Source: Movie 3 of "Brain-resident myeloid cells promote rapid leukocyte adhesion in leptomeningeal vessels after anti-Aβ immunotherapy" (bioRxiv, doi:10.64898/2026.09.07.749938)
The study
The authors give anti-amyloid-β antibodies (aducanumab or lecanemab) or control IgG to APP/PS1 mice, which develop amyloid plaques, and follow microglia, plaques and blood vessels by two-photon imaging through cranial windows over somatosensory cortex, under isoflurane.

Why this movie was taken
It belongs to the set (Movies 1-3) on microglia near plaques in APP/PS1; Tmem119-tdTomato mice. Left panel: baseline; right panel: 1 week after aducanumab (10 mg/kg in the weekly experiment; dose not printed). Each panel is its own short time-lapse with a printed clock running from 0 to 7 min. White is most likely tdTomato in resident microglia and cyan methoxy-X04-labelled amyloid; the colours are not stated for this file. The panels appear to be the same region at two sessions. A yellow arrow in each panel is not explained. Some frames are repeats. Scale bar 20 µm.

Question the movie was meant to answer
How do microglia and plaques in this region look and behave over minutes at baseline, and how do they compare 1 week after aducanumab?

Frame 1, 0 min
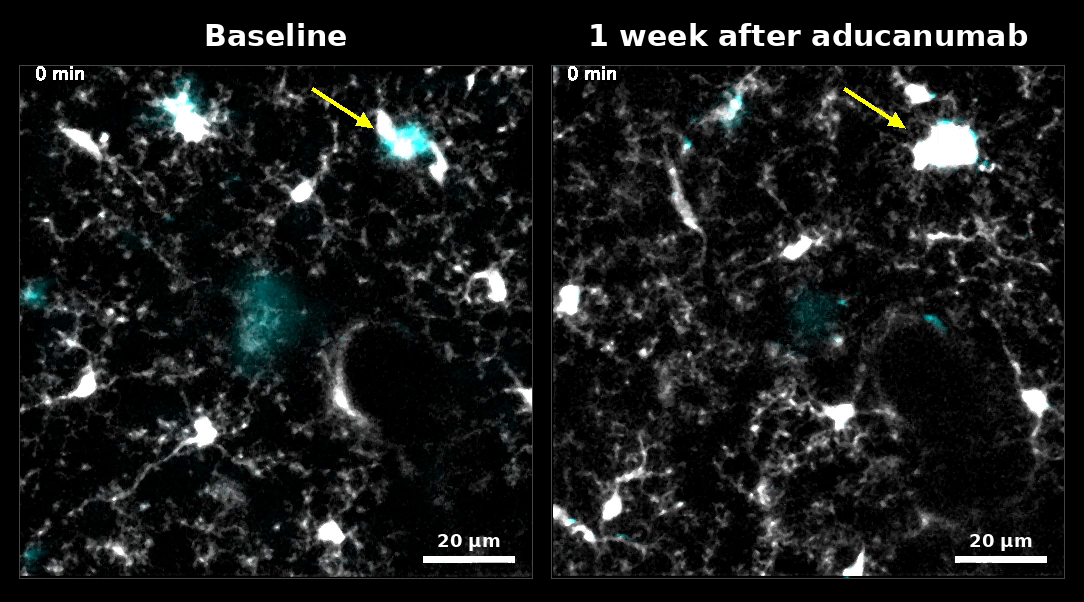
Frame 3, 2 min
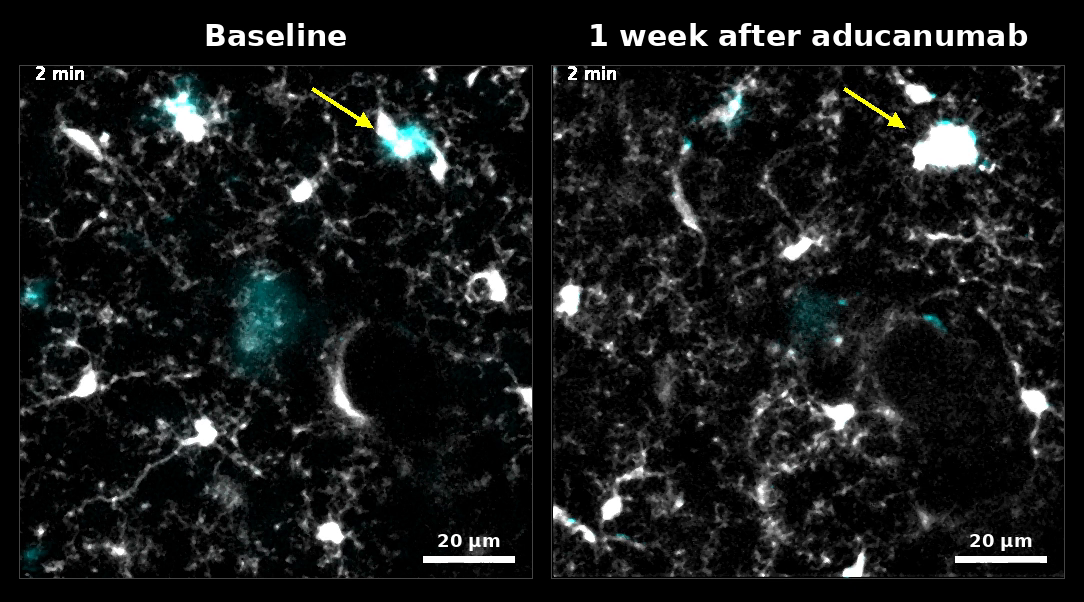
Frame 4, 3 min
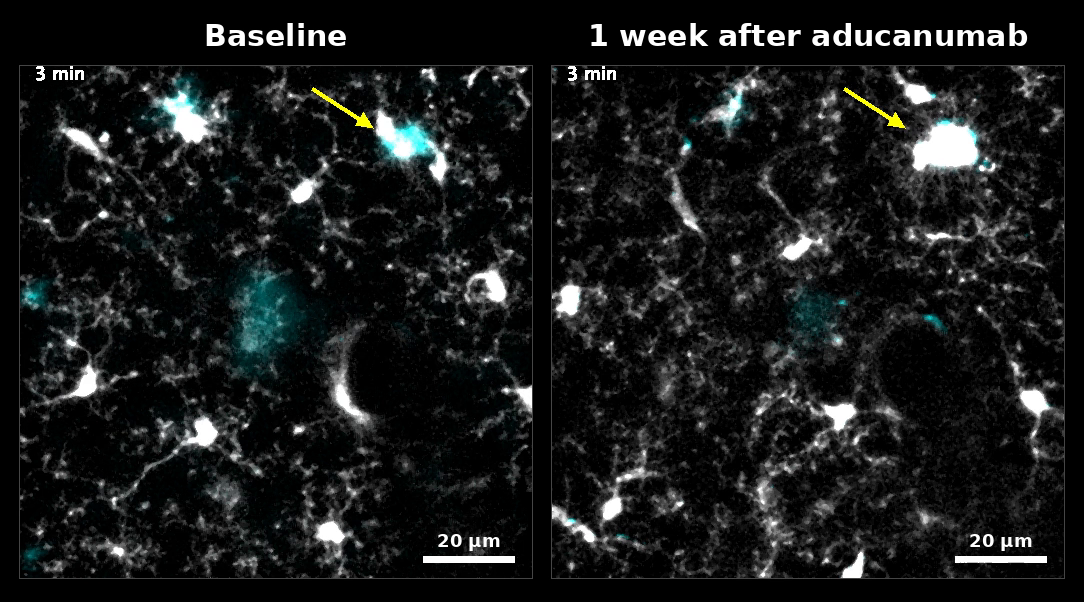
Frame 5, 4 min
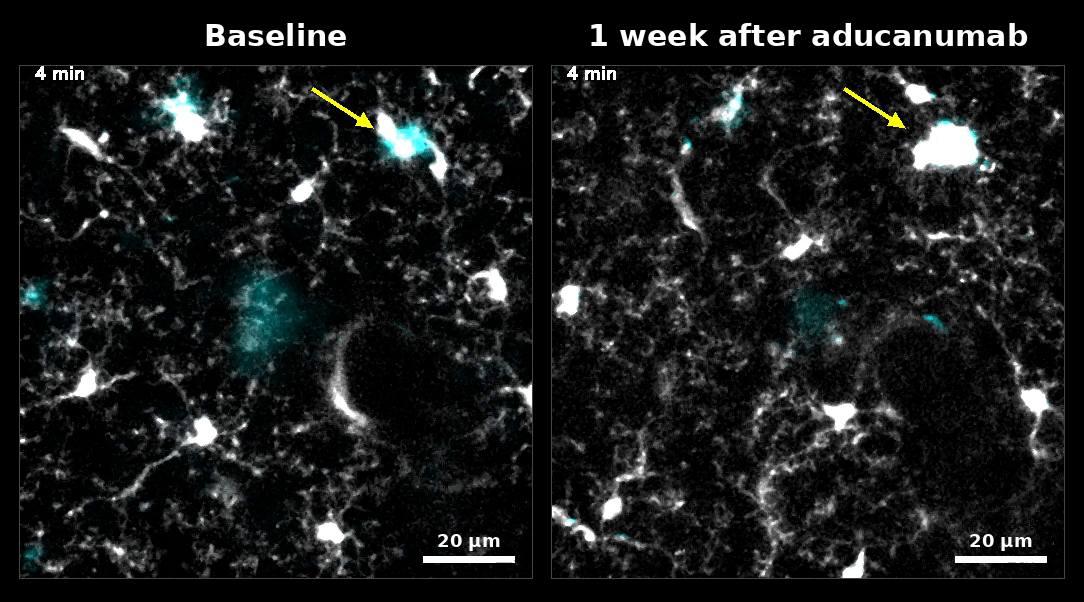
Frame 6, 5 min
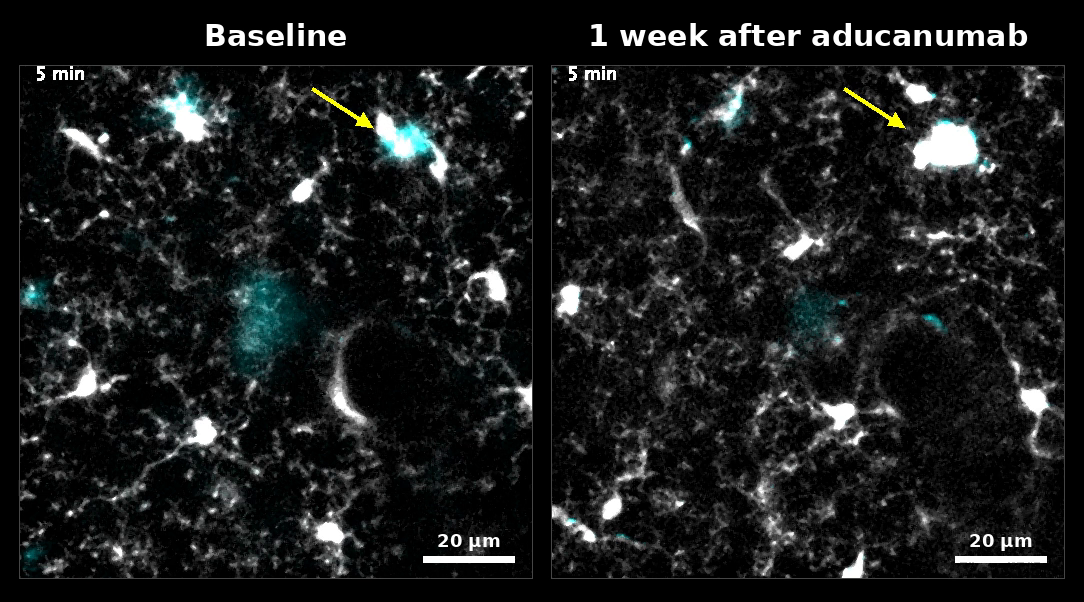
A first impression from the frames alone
Neighbouring compact plaques show opposite outcomes one week after aducanumab. Seen: at baseline both compact plaques carry bright tdTomato cells. In the treated session the arrowed plaque is occupied by a dense tdTomato mass with amyloid at its rim, while the second has lost its bright star-shaped cluster and keeps only a small, faint amyloid remnant with little tdTomato. Both states are steady for 9 min. Inference: microglial engagement may run plaque by plaque. One plaque may be in active envelopment while the other has already been cleared and left, or microglia may have concentrated on one at the other's expense. A tilted or shifted plane could also cut the two plaques at different levels.

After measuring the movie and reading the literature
One plaque gains microglia, its neighbour appears poorer
A week after antibody treatment one amyloid plaque shows more bright microglia and one neighbour about 48 micrometres away shows fewer, but with one pair of plaques, no depth stack and no control pair, a real local difference cannot be told from imaging a different level.

The test that would settle this, depth-matched stacks of both plaques with an IgG pair, cannot be run here, and my substitutes did not separate depth from drug. The result rests on one pair of plaques in one mouse, in ten unique frames per session.

What is seen. Two compact plaques about 48 um apart both carry bright microglia at baseline. A week after aducanumab, bright tdTomato area at the arrowed plaque rises from 42.5 to 103.6 um2 and at its neighbour falls from 48.7 to 12.8 um2. The signs are opposite at four of four thresholds, and the general background rises, so global gain does not explain the neighbour's dimming.

What is not established. The arrowed mass is saturated, so amyloid can appear only at its edge. Figure 1g, by eye the same plaque, shows a solid core persisting inside it. At the neighbour, amyloid with microglial processes remains. Its visible area halves, but cyan black levels differ between panels. An offset that reproduces the diffuse plaque would predict even less amyloid at the neighbour than is seen, while no single gain and offset fits both plaques. Clearance is therefore unproven.

Depth or biology? In Movie 3, none of seven plaque-distant cell bodies reappears within 5 um, against three of nine under IgG. The vessel outline, diffuse plaque and edge deposits also change. These suggest a different optical level. But in Movie 2, where plaque and vessel look aligned, none of five reappears either, and amyloid correlation is as low (0.42 against 0.40; IgG 0.92). Replacement thus goes with treatment as well, in two treated movies against one control. I put a level difference at 45% and withdraw a firmer verdict.

The alternatives are a real plaque-by-plaque response (25%) and ordinary fluctuation (20%). In untreated mice, microglial enclosure differs between plaques and occasionally reverses (PMC4370641). Transfer of cells between these plaques, and 'cleared and left', are untested: no cell is followed across the week, and the authors say they cannot tell repositioned from new microglia.

The paper shows the arrowed plaque but crops out its neighbour, and reports turnover and plaque size per mouse (Fig. 1, Extended Data Fig. 2). Figs 1i and 3b hold several plaques per field, but I found no neighbour comparison in the text read. If real, this would be one new example, under antibody, of known plaque-to-plaque variability.

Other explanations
(1) Real plaque-by-plaque response to antibody, about 25%. For: opposite tdTomato signs at 4 of 4 thresholds; the treated movies both lose their baseline soma positions, as the paper's turnover claim predicts in direction; Fig. 3b shows unequal recruitment among plaques in one lecanemab field. Against or missing: 1 pair, no z-stack, no IgG pair, no amyloid loss established.
(2) Fluctuation of single plaques without drug, about 20%. For: in untreated mice microglial enclosure varies between plaques and occasionally reverses (PMC4370641). Missing: IgG pair.
(3) Transfer of cells from the second plaque to the arrowed one, about 5%. No cell is tracked over the week; the paper says it cannot tell repositioned from new microglia.
(4) 'Cleared and left', about 5%. Amyloid with tdTomato on it remains, and amyloid loss is not measurable here.
Pure display scaling could account for much of the amyloid change but not for tdTomato.

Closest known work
Nearest: PMC4370641 (opened), single methoxy-X04 plaques and CX3CR1-GFP microglia followed in vivo in untreated APP-PS1(dE9). Same: microglial engagement differs between plaques and occasionally reverses (one plaque 'mainly liberated' at day 88, re-enclosed at day 92). Differs: no antibody, small new plaques (21), no neighbour pairs. Left as new: only that one pair of neighbouring compact plaques differs within a week of aducanumab, and that is unproven.
PMC13488262 (opened): same individual plaques followed under anti-ApoE4 antibody, smaller existing plaques shrink; other antibody and weeks to months.
PMC5468952 (opened): no existing plaque disappeared over 1-2 weeks in untreated APP/PS1 older than 12 months.
PMC8737330 (opened): amyloid-carrying microglia move to a lesion in vivo; not exchange between plaques.
PMC12779577 (keyword passages only): no per-plaque passage found; abstract reports microglial clearance by lecanemab.

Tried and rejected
My earlier lean to 'artefact' is withdrawn: the soma test that supported it came out the same in Movie 2 (0 of 5), whose plaque and vessel look aligned. An earlier version of the soma test gave, within 5 um without shift, 1 of 9 in Movie 3, 1 of 9 in Movie 2 and 4 of 9 under IgG (6 of 9 only at best shift), with 7 of 9 in Movie 3 between early and late baseline frames. At looser settings Movie 3 matches up to 3 of 8 at best shift.
One cyan offset for all plaques: rejected, no fit to both. tdTomato gain: rejected. Automatic vessel area: the threshold merged lumen with gaps (397 vs 183, then 460 vs 551 um2), no number claimed. tdTomato correlation: near-equal in Movies 3 and 1, so uninformative on depth. IgG neighbour test: not possible, one plaque.

